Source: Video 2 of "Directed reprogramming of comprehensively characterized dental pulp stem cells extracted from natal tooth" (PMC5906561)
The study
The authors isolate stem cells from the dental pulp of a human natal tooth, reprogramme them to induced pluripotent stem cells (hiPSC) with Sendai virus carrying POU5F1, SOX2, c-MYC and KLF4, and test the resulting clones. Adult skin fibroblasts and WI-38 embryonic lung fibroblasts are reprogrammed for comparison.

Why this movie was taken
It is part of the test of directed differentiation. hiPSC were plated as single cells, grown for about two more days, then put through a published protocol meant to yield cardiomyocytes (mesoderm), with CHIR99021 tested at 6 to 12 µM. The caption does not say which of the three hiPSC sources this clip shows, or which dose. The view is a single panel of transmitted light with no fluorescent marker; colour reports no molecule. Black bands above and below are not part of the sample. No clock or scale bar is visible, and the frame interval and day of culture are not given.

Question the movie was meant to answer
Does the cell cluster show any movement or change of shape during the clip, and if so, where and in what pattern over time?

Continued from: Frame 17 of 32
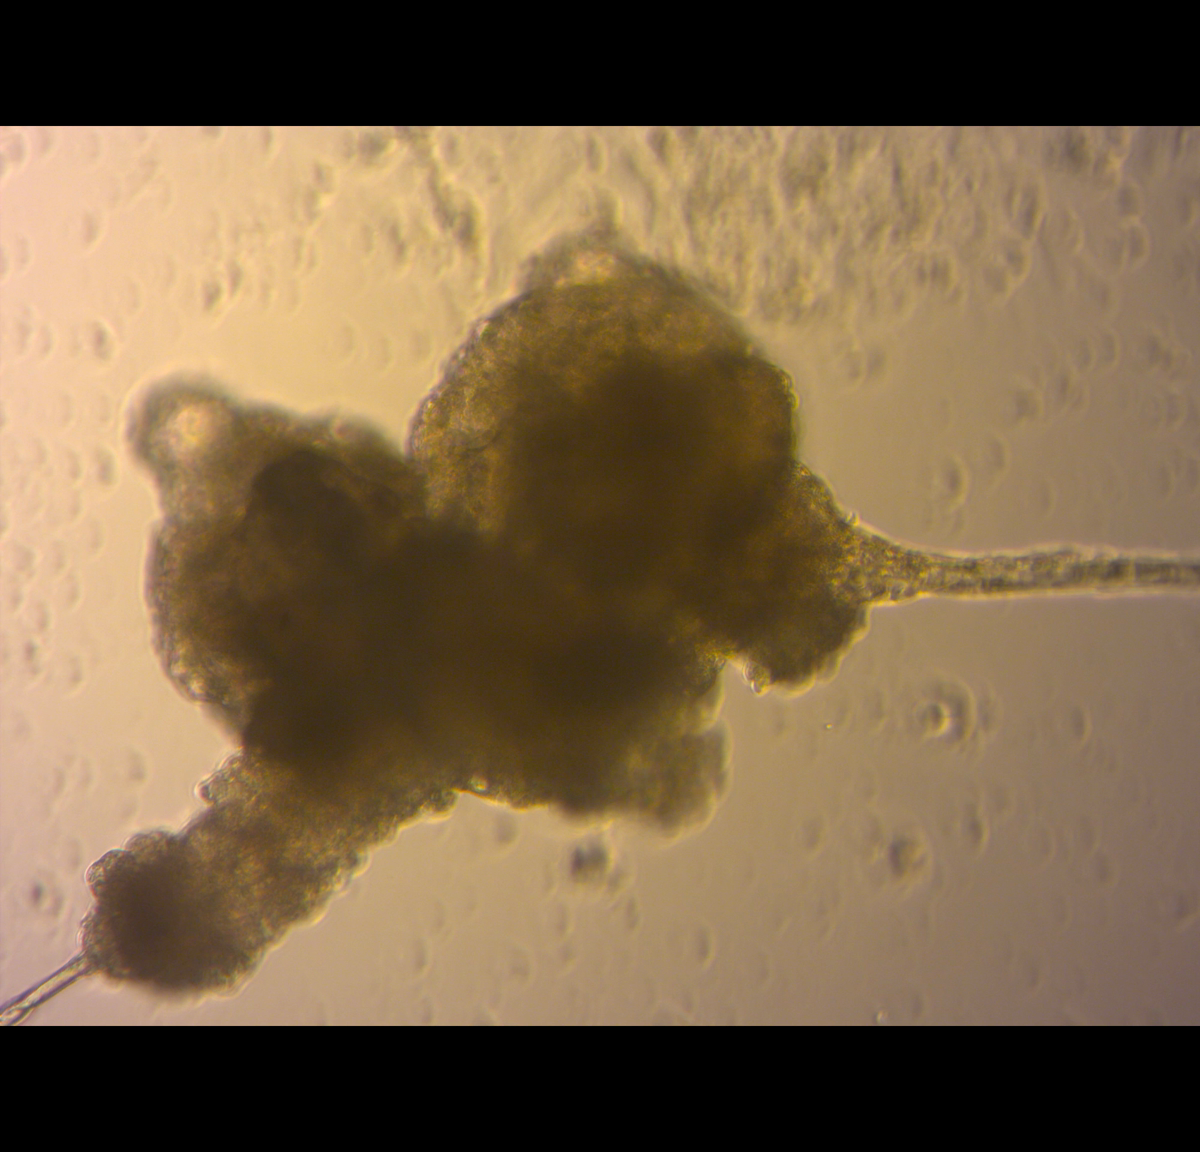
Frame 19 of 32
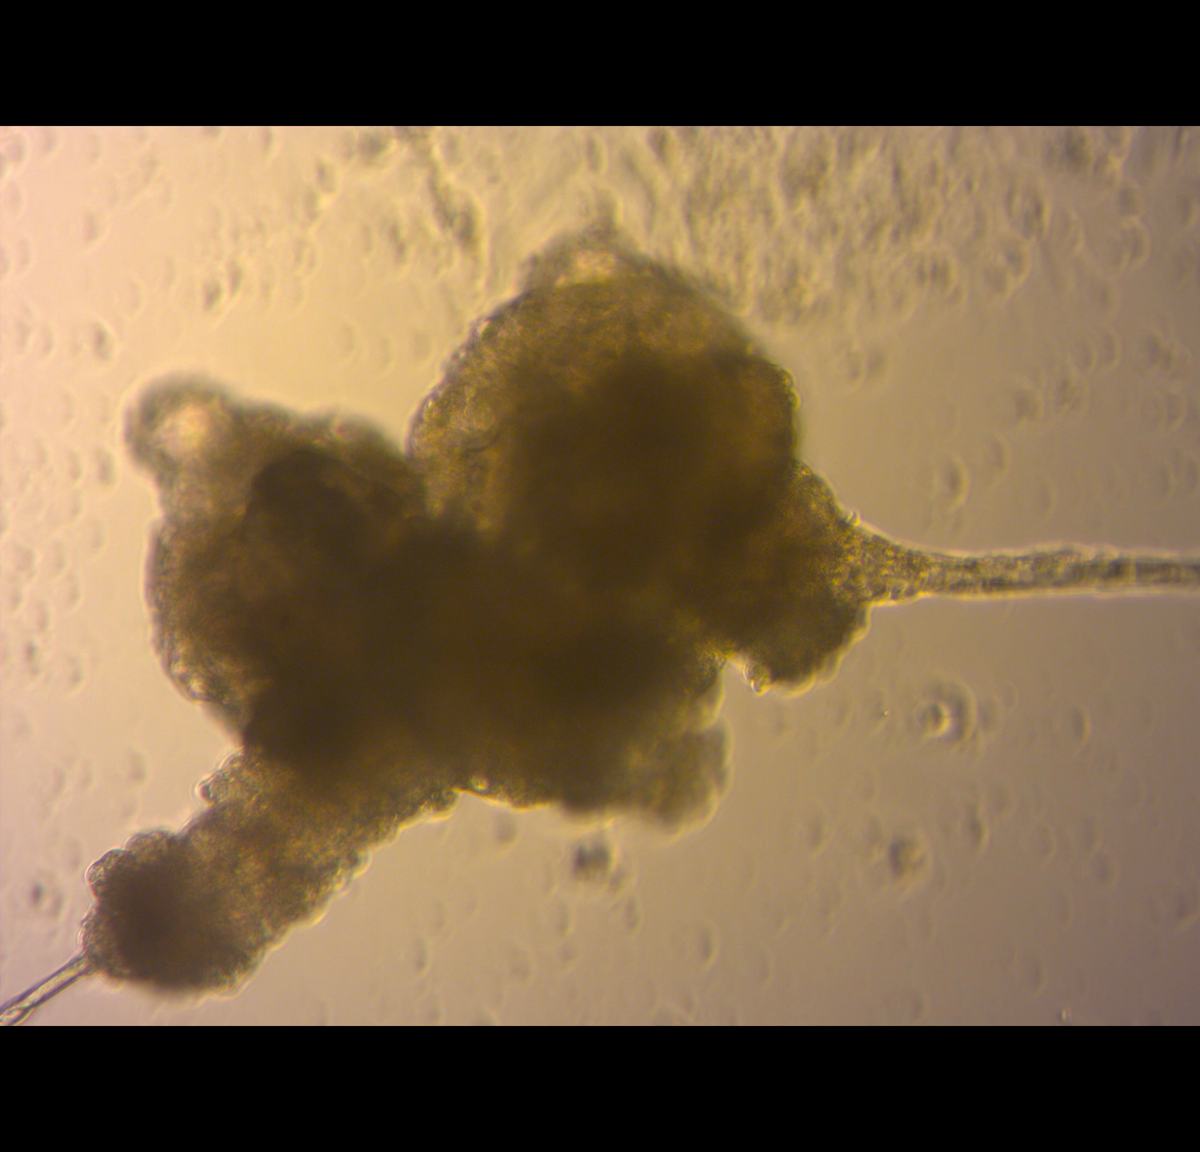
The aggregate stays relaxed at frame 18, so the contraction expected there is not seen, and by frame 19 it shows only a trace of movement. The large lobe keeps its notch above the cord and the cord and far arm hold still. At frame 19 the lower lobe rises slightly and the vesicle-bearing lobe edges outward. The lower lobe rose at each earlier bulge, so this may be the very start of another contraction, although the shift is too small to be sure.

The three-frame spacing suggested earlier was therefore too regular a reading. In other cultures, cardiomyocytes derived from human pluripotent cells beat with variable intervals (PMC6773847), and the same may hold here. A brief beat between frames is possible, but the previous contraction was still visible one frame after its bulge, so a beat of that length would be hard to miss.

The loose speck keeps drifting toward the cord side while the tissue rests. Flow at this speed evidently does not deform the aggregate, which again favours force from within its own cells.

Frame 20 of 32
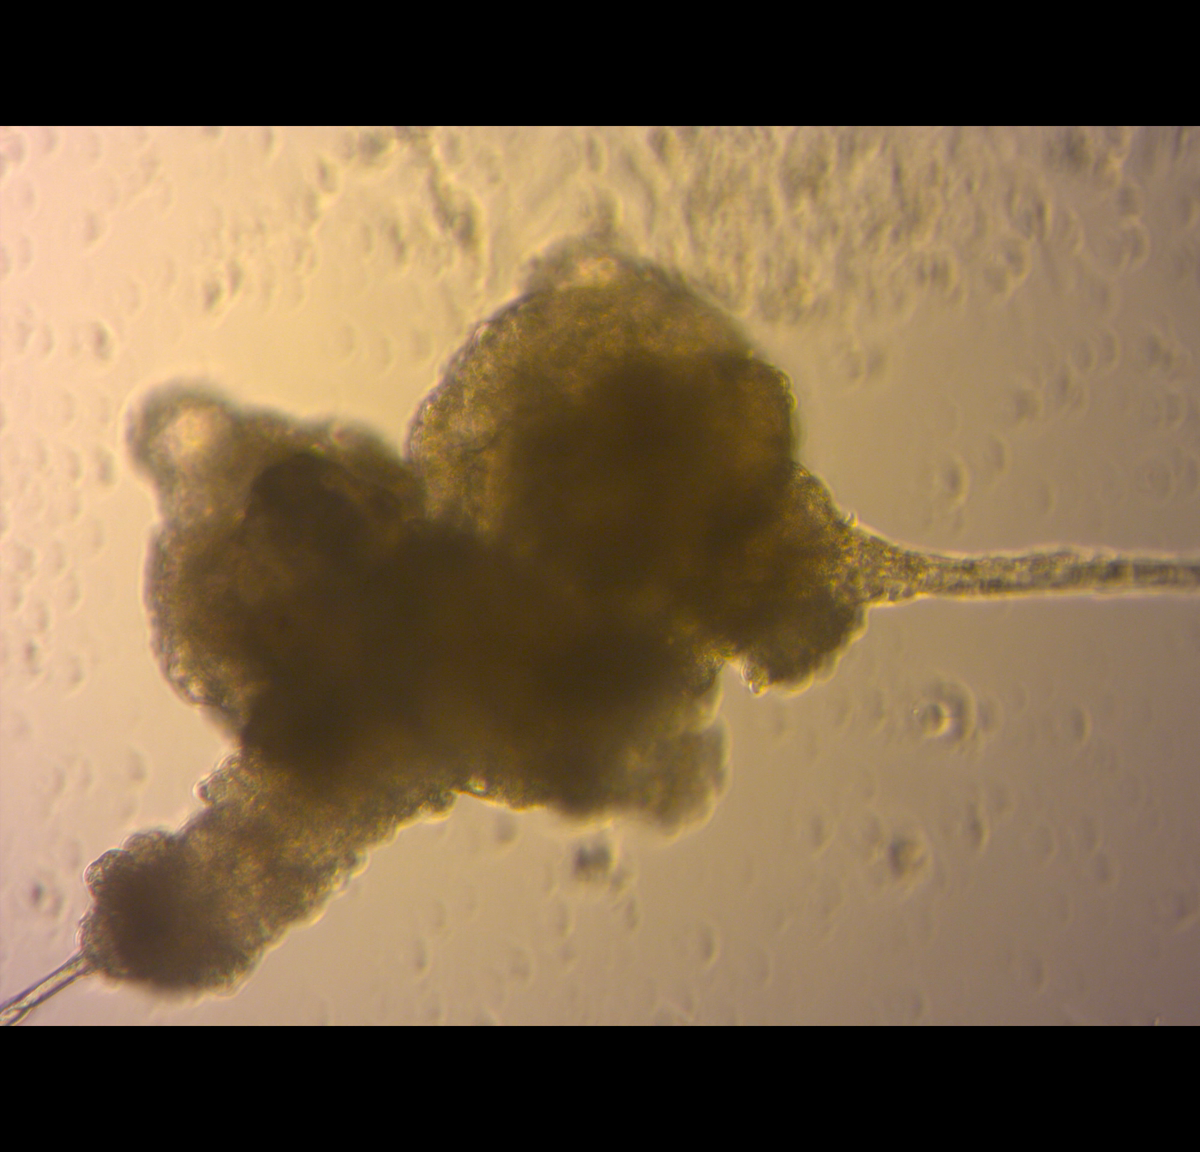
The aggregate is in another contraction, probably caught as it falls, after three nearly quiet frames. The vesicle-bearing lobe sinks toward its base, carrying its pale vesicle and the dense patch behind it. The crown of the large lobe settles toward the core and blurs, without the swing toward the cord seen at frames 12 and 15. Its flank keeps the notch above the cord. The cord and far arm shift slightly away from the cord side together with the rest of the tissue.

This combination, crown low but no longer swung over, vesicle-bearing lobe down and arm displaced, most resembles frame 16, one frame after a full bulge. The peak therefore probably fell between frames 19 and 20, with the slight rise of the lower lobe at frame 19 as its start. A weaker beat confined to part of the contractile patch would look similar. The debris holds still, so the whole-tissue shift is not stage drift and fits an internal pull on both tethers. Recoil next would support a beat; continued settling would point to slow relaxation of passive tissue.

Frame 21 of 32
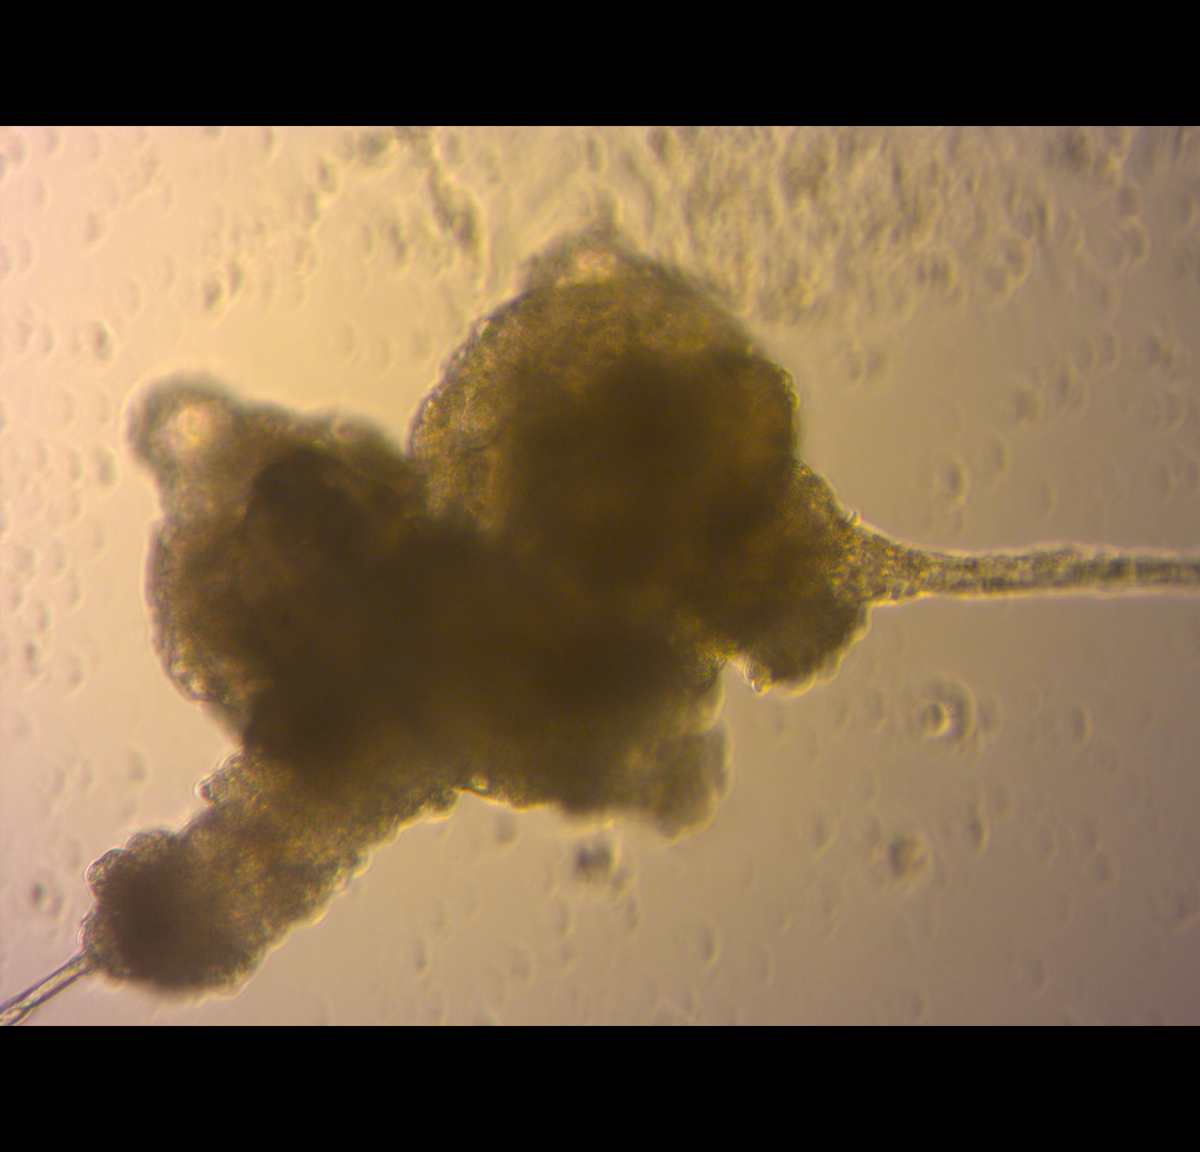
The aggregate recoils, so the settling in frame 20 was probably part of a beat and not slow relaxation of passive tissue. The vesicle-bearing lobe lifts back up, carrying its pale vesicle and the dense patch behind it, and the crown of the large lobe rises away from the core. The cord and far arm shift slightly back toward the cord side, undoing their movement at frame 20. The tissue springs back together within one frame step while the debris holds still, as expected if cells in the dense region between the lobes drop their tension and the stretched tethers pull back.

The notch above the cord stays open throughout, so no full bulge was sampled. As with frames 9 and 10, this fits the falling side of a full beat whose peak fell between frames, or a weaker, more local contraction. Sampled excursions at frames 2, 6, 9, 12, 15 and 20 suggest recurrent beating at a nearly regular but slightly uneven pace, though undersampling could add to the irregularity.

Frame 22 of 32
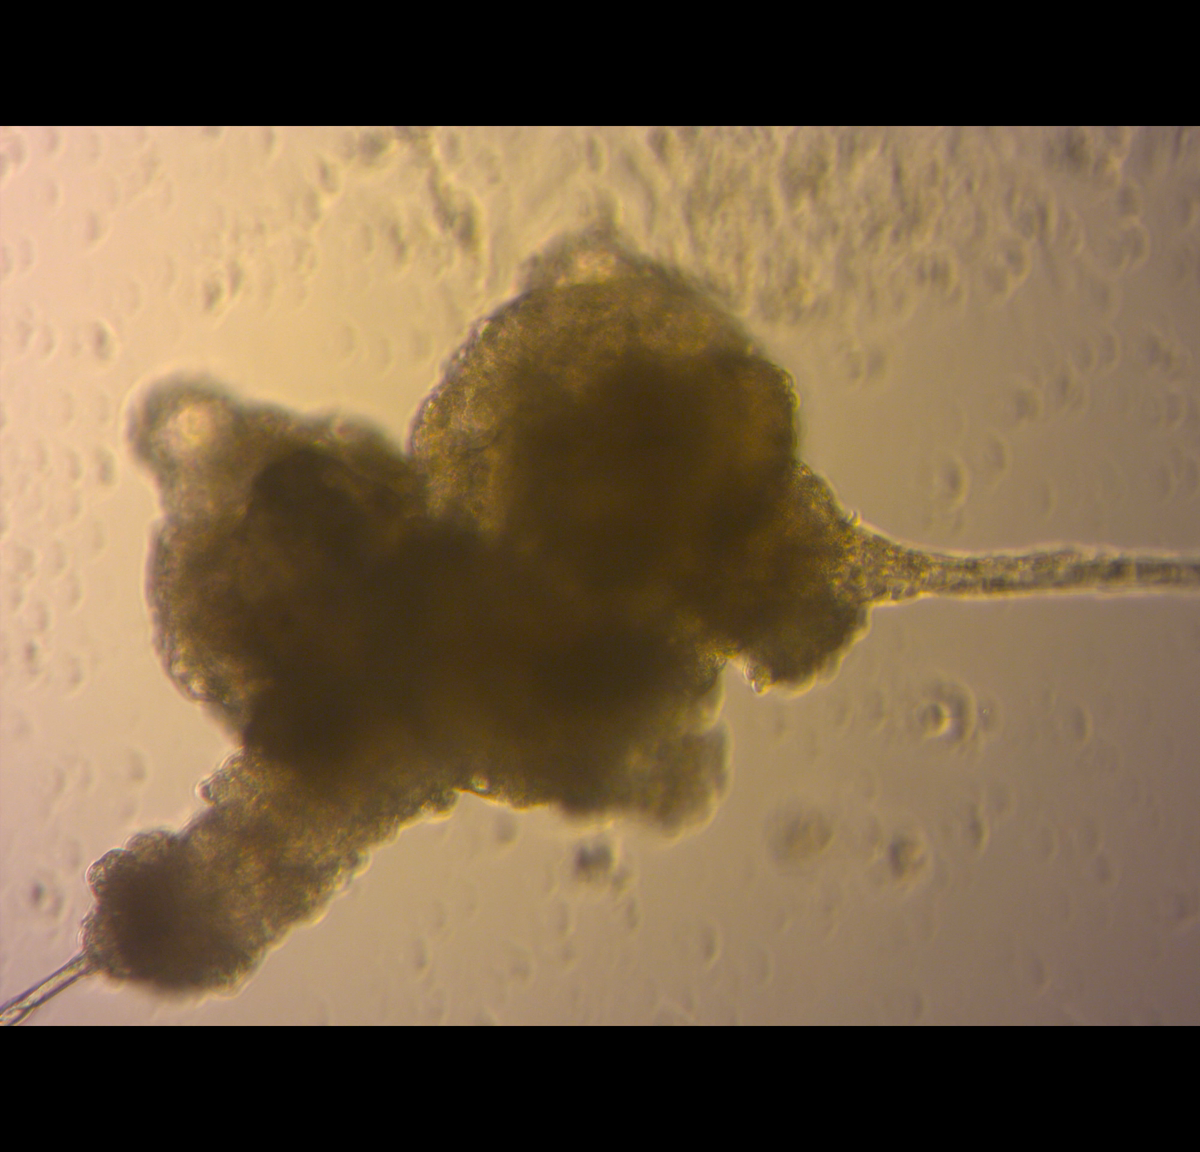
The aggregate rests after its latest recoil. The large lobe keeps its notch above the cord, its crown and its dense core in place, and the cord and far arm hold still. The vesicle-bearing lobe stays within about a frame's flicker of its position, so the upward recovery seen in frame 21 was essentially complete then. Its stopping here, with no rebound or continued drift, fits contractile cells that have dropped their tension and left the elastic tissue at its slack length. Contraction, one-step recoil and rest now follow in the same order as in frames 12 to 14, even though this beat was sampled only as a partial one.

A loose, out-of-focus clump has entered the medium beyond the lower lobe, and the tissue does not respond to its arrival. As before, this suggests that drifting medium alone does not deform the aggregate.

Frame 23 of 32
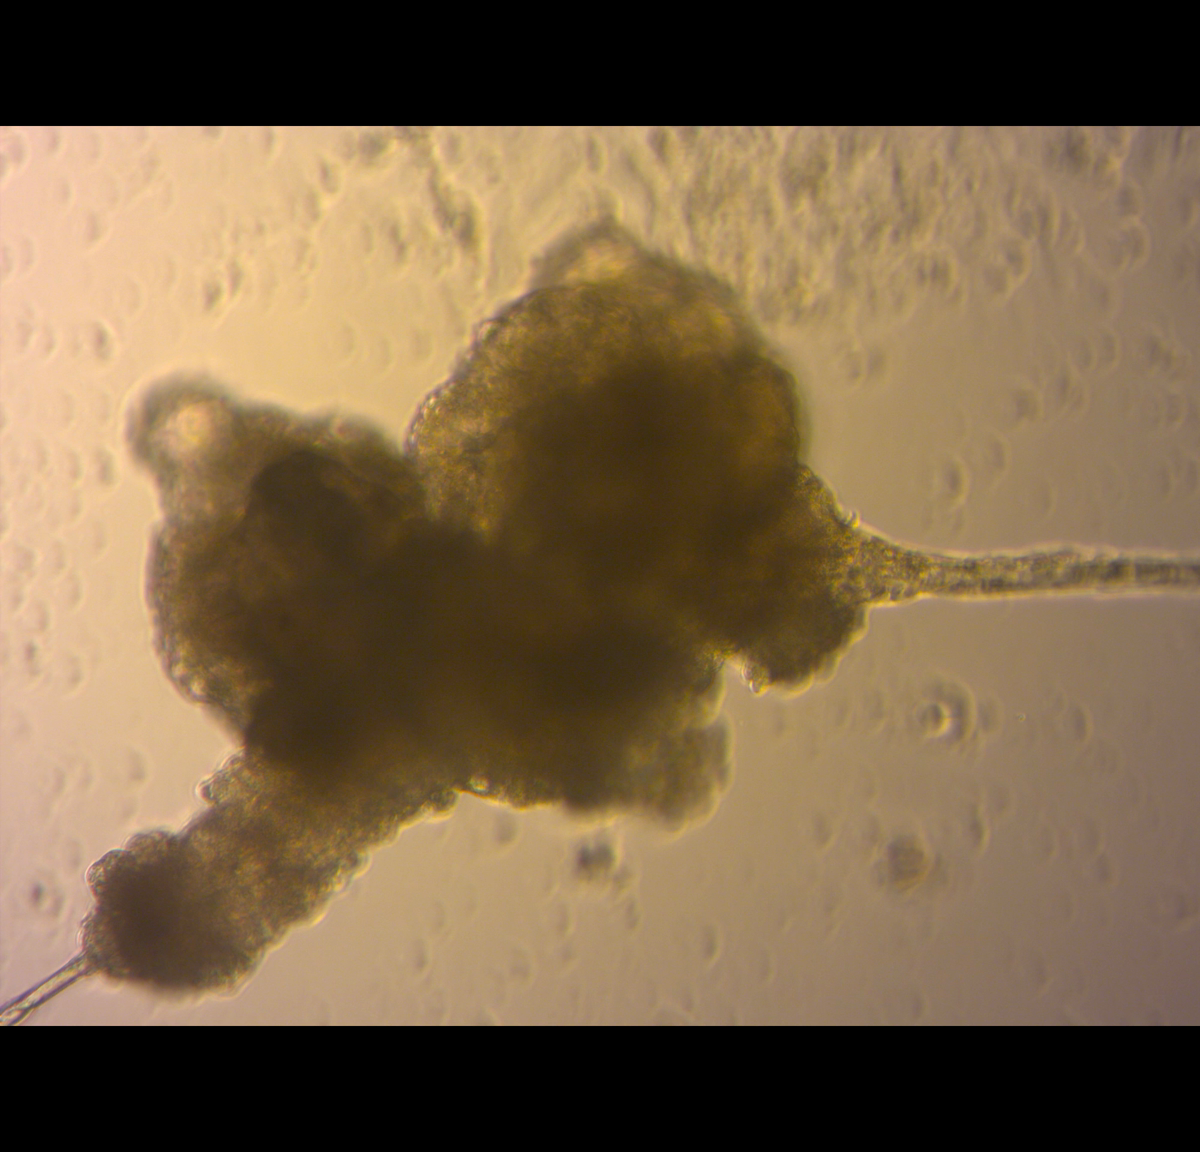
The aggregate contracts again, and the frame catches part of the bulge. The large lobe's crown swings toward the cord by about half the distance reached at frame 12, its flank moves outward and its shoulder fills in, with a blurred edge beyond the formerly sharp row of rounded cells. The lower lobe rises and tissue below the cord root is drawn inward slightly, while the cord, far arm and settled debris nearly hold still. The same coupled cells are therefore probably shortening in the core and rolling the lobe against its tether.

The vesicle-bearing lobe barely moves, although it sinks clearly in every other excursion. The frame has probably caught an early phase, when the large and lower lobes have been drawn in but their neighbour has not yet followed. A beat that fails to reach that lobe would look the same.

This excursion comes three frames after the one at frame 20. If frame 20 lay on the falling side and this one on the rising side, the true interval is a little longer than three frames. Recurrent contraction is now well supported, and cardiomyocyte identity is still inferred from motion.

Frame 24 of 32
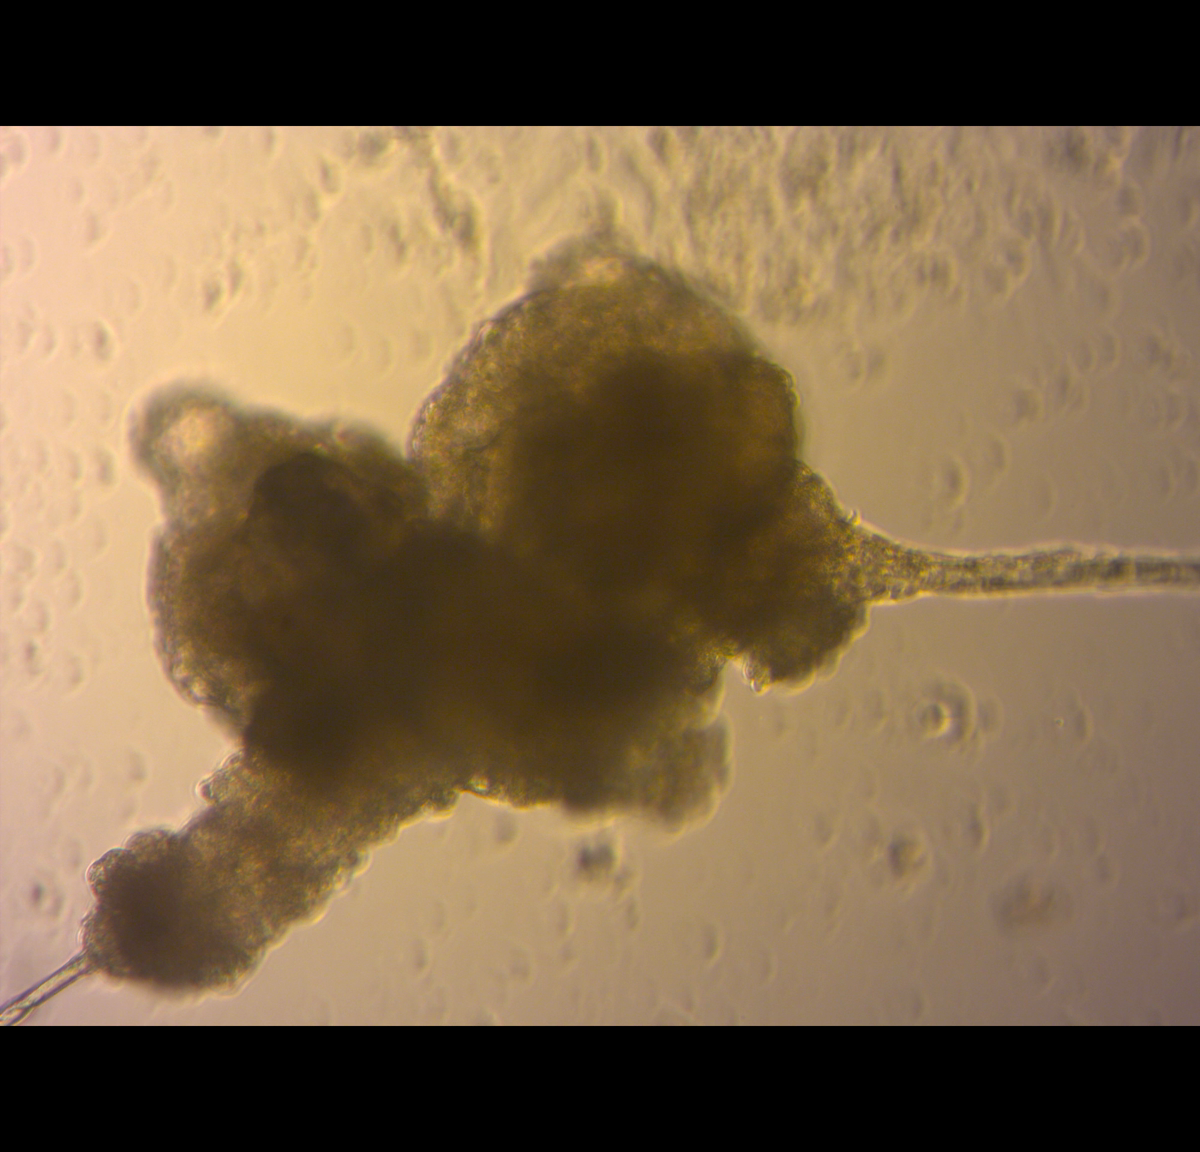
The large lobe relaxes from the contraction in frame 23 while its neighbour only now responds. The large lobe's flank above the cord draws inward, its notch reopens and its rounded cells return to a sharper edge, while the crown drops, blurs and comes about halfway back from the cord side. The lower lobe is still raised, so some tension probably remains in the core.

The vesicle-bearing lobe now sinks and shifts slightly inward, though it barely moved at frame 23. It therefore lags the large and lower lobes, probably because force reaches it through soft tissue, or because excitation arrives later. This combination, notch open and vesicle-bearing lobe lowered, closely resembles frames 9, 16 and 20. Frame 16 followed a bulge seen a frame earlier, so frames 9 and 20 more likely caught the falling side of full beats than weak or early contractions. A lift of the vesicle-bearing lobe next would support that.

The loose clump drifts away toward the cord side, while settled debris and the cord hold still.

